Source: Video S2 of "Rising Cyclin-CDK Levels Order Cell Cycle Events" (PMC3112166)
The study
The authors set Clb2 at different fixed levels in single budding yeast cells (Saccharomyces cerevisiae) and measure how mitotic events respond. In the experimental strain (clb1,3,4Δ), Clb2-YFP is the only mitotic cyclin and is made only when the hormone deoxycorticosterone (DOC) is present. CDC20, needed to degrade Clb2, is switched off with methionine.

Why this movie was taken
It is an example cell from the tubulin assay. Cells were arrested before mitosis by washing out DOC, given methionine, then given a short pulse of DOC (5 to 15 min in the methods) to make Clb2-YFP, washed, and filmed on agar at 30°C. Tub1-CFP (cyan) reports tubulin; spindle state is scored from it by eye. Grey is phase contrast, overlaid in a single panel. Clb2-YFP is not shown, and the Clb2 level of this cell is not given. One frame every 3 min, 38 frames, so about 111 min. No clock or scale bar is printed.

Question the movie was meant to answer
After a pulse of Clb2, does the tubulin signal in the cell change, how, and when?

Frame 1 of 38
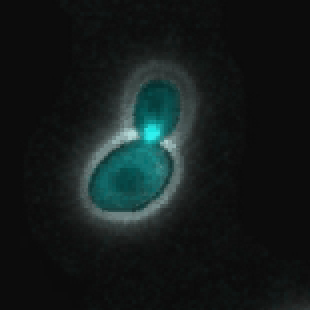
This budding yeast cell is held just before mitosis, with a mother, a large bud and no sign of an extended spindle. Tub1-CFP labels all microtubules plus free tubulin in the cytoplasm, and here its strong signal is one compact spot at the bud neck, on the bud side. In yeast, microtubules grow from spindle pole bodies embedded in the nuclear envelope, which stays closed through mitosis. The spot is therefore probably duplicated, still unseparated pole bodies with their short microtubules, although a very short spindle, or one seen end-on, would look the same. Its place at the neck suggests that astral microtubules and motors have already drawn the nucleus there. The diffuse signal is unpolymerised tubulin, and the darker round areas are probably vacuoles excluding it.

In other work, B-type cyclin–Cdk1 is needed to separate the poles so that kinesin-5 motors can build a bipolar spindle: cells lacking all six Clbs cannot do it, whereas cells lacking only Clb1–4 do it poorly and late [PMC2865516]. Mitotic Clbs also switch bud growth from the tip to all sides, and the somewhat elongated bud fits a low-Clb history. With Clb2 the only mitotic cyclin, this cell tests whether one pulse is enough to form a spindle. Because Cdc20 is off, Clb2 should persist and anaphase should be blocked, so a short metaphase-like bar is the expected end point.

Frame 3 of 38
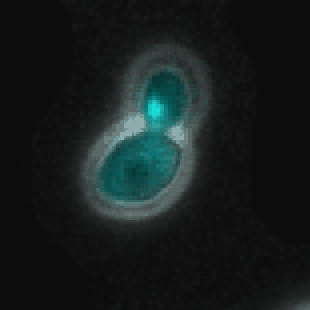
The microtubule-organising centre has moved from the neck into the bud over these 6 minutes, but the cell has not clearly built a spindle. The Tub1-CFP spot shifts bud-ward in both steps relative to the neck, ending roughly a quarter of the way into the bud and nearer one side. Its slight lengthening along the mother–bud axis could be an early separation of the poles, but focus is drifting, so I would not score it as a bar yet.

Cytoplasmic microtubules probably reach the bud cortex and are pulled by dynein, or guided along actin by Kar9 and myosin V, dragging the nucleus with them. Unseparated poles would have no opposing pole to hold them toward the mother. In other work, blocking the Kar9 sites that Clb4–Cdk1 phosphorylates leaves Kar9 on both poles more often, which is thought to let both be directed toward the bud [PMC7895971]; this strain has no Clb4. The weaker signal trailing to the neck may be microtubules pointing back to the mother, or just free tubulin. This movement alone does not show a response to Clb2.

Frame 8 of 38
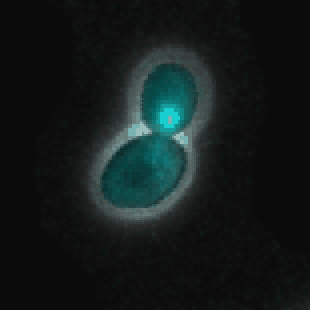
The microtubule-organising centre is still being swung about within the bud, and 21 minutes into the movie the cell has no resolvable bipolar spindle. The Tub1-CFP focus crosses from one side of the bud to the midline, reaches deepest into the bud at frame 6, drops back toward the neck at frame 7, and is now about as deep as it was at frame 3. It therefore wanders in the neck-ward part of the bud without a lasting further advance. It stays rounded, which weakens the idea that its slight lengthening at frame 3 was early pole separation.

At frame 6 a faint streak runs from the focus toward the bud tip and is gone 3 minutes later. It is probably a cytoplasmic microtubule that grew and then shrank or left focus; such microtubules pushing or pulling on the cortex would explain the wandering. The focus is broadest now, in both directions, so it may be leaving the focal plane; added microtubules or a short spindle seen end-on remain possible.

The bud keeps enlarging in width and length while the mother hardly changes, so growth continues during the spindle delay.

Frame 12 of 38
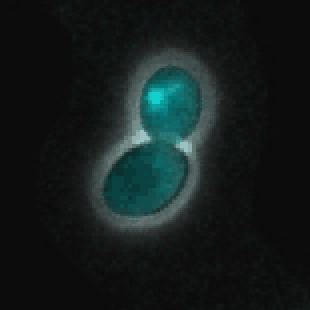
The organising centre now sits against the cortex of the bud and moves along it, probably dragged by the bud's microtubules, and at 33 minutes the cell still has no clear bipolar spindle. The Tub1-CFP focus stays near the neck but blurs further at frame 9, cannot be found at frame 10, then reappears compact against one side of the bud and moves tipward along it. At frame 10 the diffuse signal rises across the bud but not in the mother, as expected if the pole bodies and their microtubules have swung above or below the focal plane within the bud. Disassembly and rebuilding within minutes is less likely. The broadening that began at frame 8 was then probably the start of this excursion, not a build-up of microtubules.

In both of the last two frames a faint, thin fibre runs from the focus across the bud toward the opposite side near the tip. One bright end and a dim fibre suit a cytoplasmic microtubule, or a few, better than a spindle, which should be a short bar of more even brightness. Such fibres could push on the far cortex, or dynein could pull on them or on unseen ones.

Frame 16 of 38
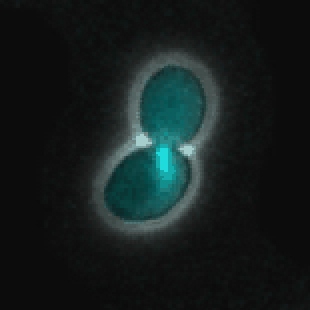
The cell has probably built a short bipolar spindle, first hinted at 36 minutes (frame 13) and clear from 39 minutes (frame 14), and is now carrying it from bud to mother. At frame 13 the compact Tub1-CFP focus near the bud tip is only about one and a half times longer than wide. Three minutes later it is a bar about twice as long as wide, and it stays so. This would fit Clb2 having allowed the poles to separate and kinesin-5 to push them apart, though a thick bundle from unseparated poles is not excluded, and a spindle formed earlier could have turned into view.

The bar crosses more than half the bud's length to the neck within one 3-minute interval, lies in the neck at frame 15 and is just inside the mother now. Its bright part stays about a quarter of the mother's length, so this is movement of the whole structure, not anaphase elongation. A dimmer fibre into the bud at frame 14, and a tail into the mother now, are probably astral microtubules; dynein could be pulling from the mother cortex. In other work, spindles in cells arrested by Cdc20 depletion also shuttle through the neck [PMC5365125].

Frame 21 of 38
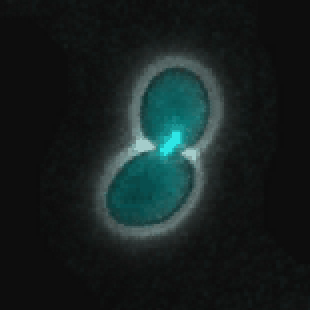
The cell now holds a short, compact spindle at the bud neck, and at 60 minutes it has not entered anaphase. The Tub1-CFP bar is more evenly bright along its length than the earlier focus with a dim fibre. Its persistence for eight intervals since frame 13 strengthens the case for separated poles, although the poles themselves are not resolved. The bar looks longest at frame 18 but is shorter again 3 minutes later, so this is tilt or focus rather than sustained elongation. A steady short length is what blocked Cdc20 should give: securin persists and sister chromatids stay joined, resisting the outward push of kinesin-5.

The move into the mother was not a one-way transfer: the spindle straddles the neck, slips back into the mother at frame 19, then returns and tilts obliquely. Astral microtubules pulled from both cortices probably cause this tug-of-war, but I see no distinct fibres now.

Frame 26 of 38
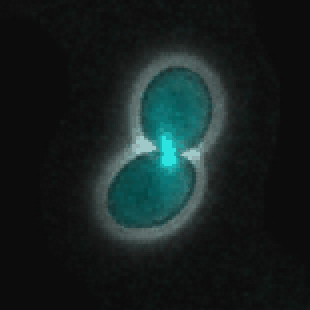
The spindle stays short while the cell keeps shifting it through the neck, so at 75 minutes there is still no anaphase. The Tub1-CFP bar lies obliquely at the neck, mostly on the bud side, through frame 24. It moves fully into the bud at frame 25 and is back across the neck 3 minutes later, now nearly along the mother–bud axis with its brightest part reaching the mother. Small length changes, such as the longer bar at frame 22, reverse by the next frame, and the dimmer, broader bar at frame 25 is probably out of focus.

About 39 minutes have passed since a bar was first suggested. The spindle now spans the neck without elongating, so poor placement is unlikely to be what holds it back; intact cohesion under the Cdc20 block explains it better. The quick reversals suggest that cytoplasmic microtubules still pull from both cortices. A faint haze through the neck at frame 25 could be one, but free tubulin would look similar.

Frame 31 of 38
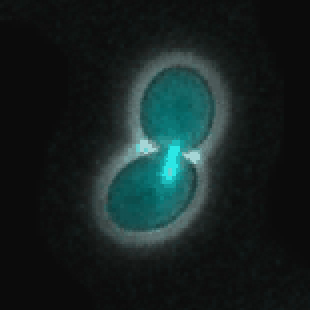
The cell keeps its spindle threaded through the neck, and 90 minutes into the movie there is still no anaphase, but the spindle has become moderately longer. The Tub1-CFP bar stays across the neck throughout but pivots there, reversing its tilt by frame 28, and slides toward the mother at frame 29, toward the bud at frame 30 and mother-ward again now. Its two ends shift in the same direction at each of these steps, so cytoplasmic microtubules are probably still pulling the whole spindle from both sides. Faint arms spreading from its bud-side end at frame 29 could be astral microtubules reaching the cortex near the neck.

The bar looks short and wedge-shaped at frame 28, but at frames 29, 30 and 31 it is longer than in any earlier frame, over a third of the mother's length instead of about a quarter. Tilt could lengthen a single view, but three in a row suggest that kinesin-5 is probably stretching the metaphase spindle somewhat. Neither end runs deep into mother or bud, so this is not anaphase elongation, as expected if cohesion still holds under the Cdc20 block.

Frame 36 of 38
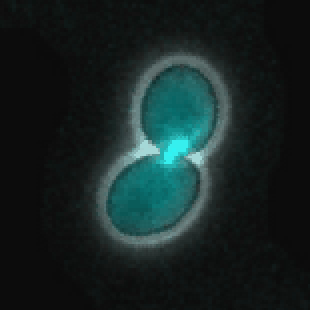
The cell still holds a metaphase-like spindle at 105 minutes and moves it back and forth through the neck, with no anaphase. The Tub1-CFP bar begins mostly on the mother side, slides toward the bud by frame 33, lies almost wholly in the bud at frame 35, and is back across the neck, tilted, 3 minutes later. The bud-side end swings further than the mother-side end, but the two move in the same direction. In anaphase, they would instead move apart into mother and bud.

The spindle remains longer than it was in its first 45 minutes. The bar is longest of all at frames 33 and 35, and is shorter and thicker at frame 32 and now, when it lies obliquely. Tilt and focus probably explain these swings, and because tilt can only hide length, the longest views are the best guide, so modest net stretching is likely. Faint extensions from its bud-side end at frame 34 and now, the latter curving toward the bud's side, are probably astral microtubules; dynein pulling on such fibres could drive these excursions.

About 69 minutes of bar-like signal argue for a metaphase-like arrest, consistent with cohesion persisting without Cdc20. In other work, Cdc20-depleted spindles changed length by only about 13% over 15 minutes once arrested [PMC5365125]. Whether Clb2 remains high cannot be seen here.

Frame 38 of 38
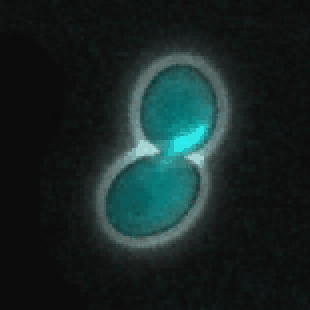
The cell ends the movie at 111 minutes without anaphase, with its spindle pulled off the neck and into the bud. The Tub1-CFP bar slides bud-ward at frame 37, its mother-side end following instead of staying behind, and then turns further to lie obliquely along the bud's flank. At frame 37 a faint fibre continues from its bud-side end along the cortex, the same side as the curved extension at frame 36. This supports an astral microtubule being pulled there, probably by dynein. The weak signal through the neck could be opposing microtubules or free tubulin. The bar is somewhat longer than at frame 36, and keeps the greater length it has had since frame 29.

Overall, tubulin went from a mobile focus to a probable bipolar spindle at about 36 to 39 minutes of filming. That spindle lengthened by about a third from 84 minutes but stayed a single bar smaller than the bud. This fits one Clb2 pulse being enough for spindle assembly, with the Cdc20 block preventing anaphase. One cell of unknown Clb2 level, without an unpulsed control here, cannot show how much Clb2 is needed or how the level sets this delay.

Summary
B-type cyclin–Cdk1 lets budding yeast separate its duplicated spindle pole bodies and build a bipolar spindle inside the closed nucleus, while cytoplasmic microtubules move that nucleus between mother and bud. This cell, with Clb2 as its only mitotic cyclin, began filming with Tub1-CFP concentrated in one focus at the neck, probably unseparated poles. For about 33 minutes the focus roamed the bud, sometimes with a faint fibre attached, as if cytoplasmic microtubules were pulling or pushing it.

From 36 to 39 minutes the focus became a persistent bar, probably a short spindle with kinesin-5 holding the poles apart. The cell carried it into the mother by 45 minutes, then shifted it repeatedly through the neck; at 111 minutes it lay in the bud. From 84 minutes the bar was about a third longer, but its ends mostly moved together and never separated into mother and bud. That fits a metaphase-like arrest in which, without Cdc20, securin persists and cohesion holds the sister chromatids together. In the paper's Video S3, where CDC20 was switched back on, the tubulin bar more than doubled its length in about 9 minutes and ran from mother into bud. The bud enlarged throughout.

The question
Yes, the tubulin signal changes. A single compact focus (frames 1–12, apart from frame 10, where it has probably left the focal plane) becomes a short bar, hinted at frame 13 (36 minutes into filming) and clear from frame 14 (39 minutes). The bar then persists to frame 38, lengthening moderately from frame 29 (84 minutes) without anaphase elongation.

The movie answers partly. The change and its approximate time are visible, but pole separation is inferred because the poles are not resolved. Filming began after the pulse and wash, so 36 to 39 minutes is not the delay from Clb2 synthesis. Clb2 is not shown and there is no unpulsed cell scored for tubulin. In other work, cells lacking Clb1–4 can still separate their poles late [PMC2865516], so neither causation nor dose dependence can be judged here.

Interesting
1. The bud grows in all directions, by about two-thirds in width and half in length, and the cell makes no new bud in 111 minutes. In Video S1, a cell without Clb2 keeps a pointed bud and starts another at about 50 minutes, with polarised Spa2 at the new site. Persisting Clb2 may hold growth isotropic and block rebudding here. The growth is fairly certain, the cause a guess. Imaging Spa2 with Clb2-YFP and a pole marker, with and without the pulse, would test it.

2. The spindle keeps crossing the neck for over an hour. Cdc20-depleted cells with their other Clbs do this too, and the crossings stop when cytoplasmic microtubules are destabilised [PMC5365125], so opposing pulls are likely and loss of Clb4 is not required. The movement is certain; the motors are not shown. Deleting dynein or Kar9, or restoring Clb4, would separate the contributions.

3. The bar is longer from frame 29 on, over a third of the mother's length instead of about a quarter. Kinesin-5 might slowly stretch the arrested spindle, or the spindle might grow with the cell. Tilt alters single frames but is less likely to explain ten in a row, so confidence is moderate. Three-dimensional distances between labelled poles, with kinesin-5 reduced, would decide.

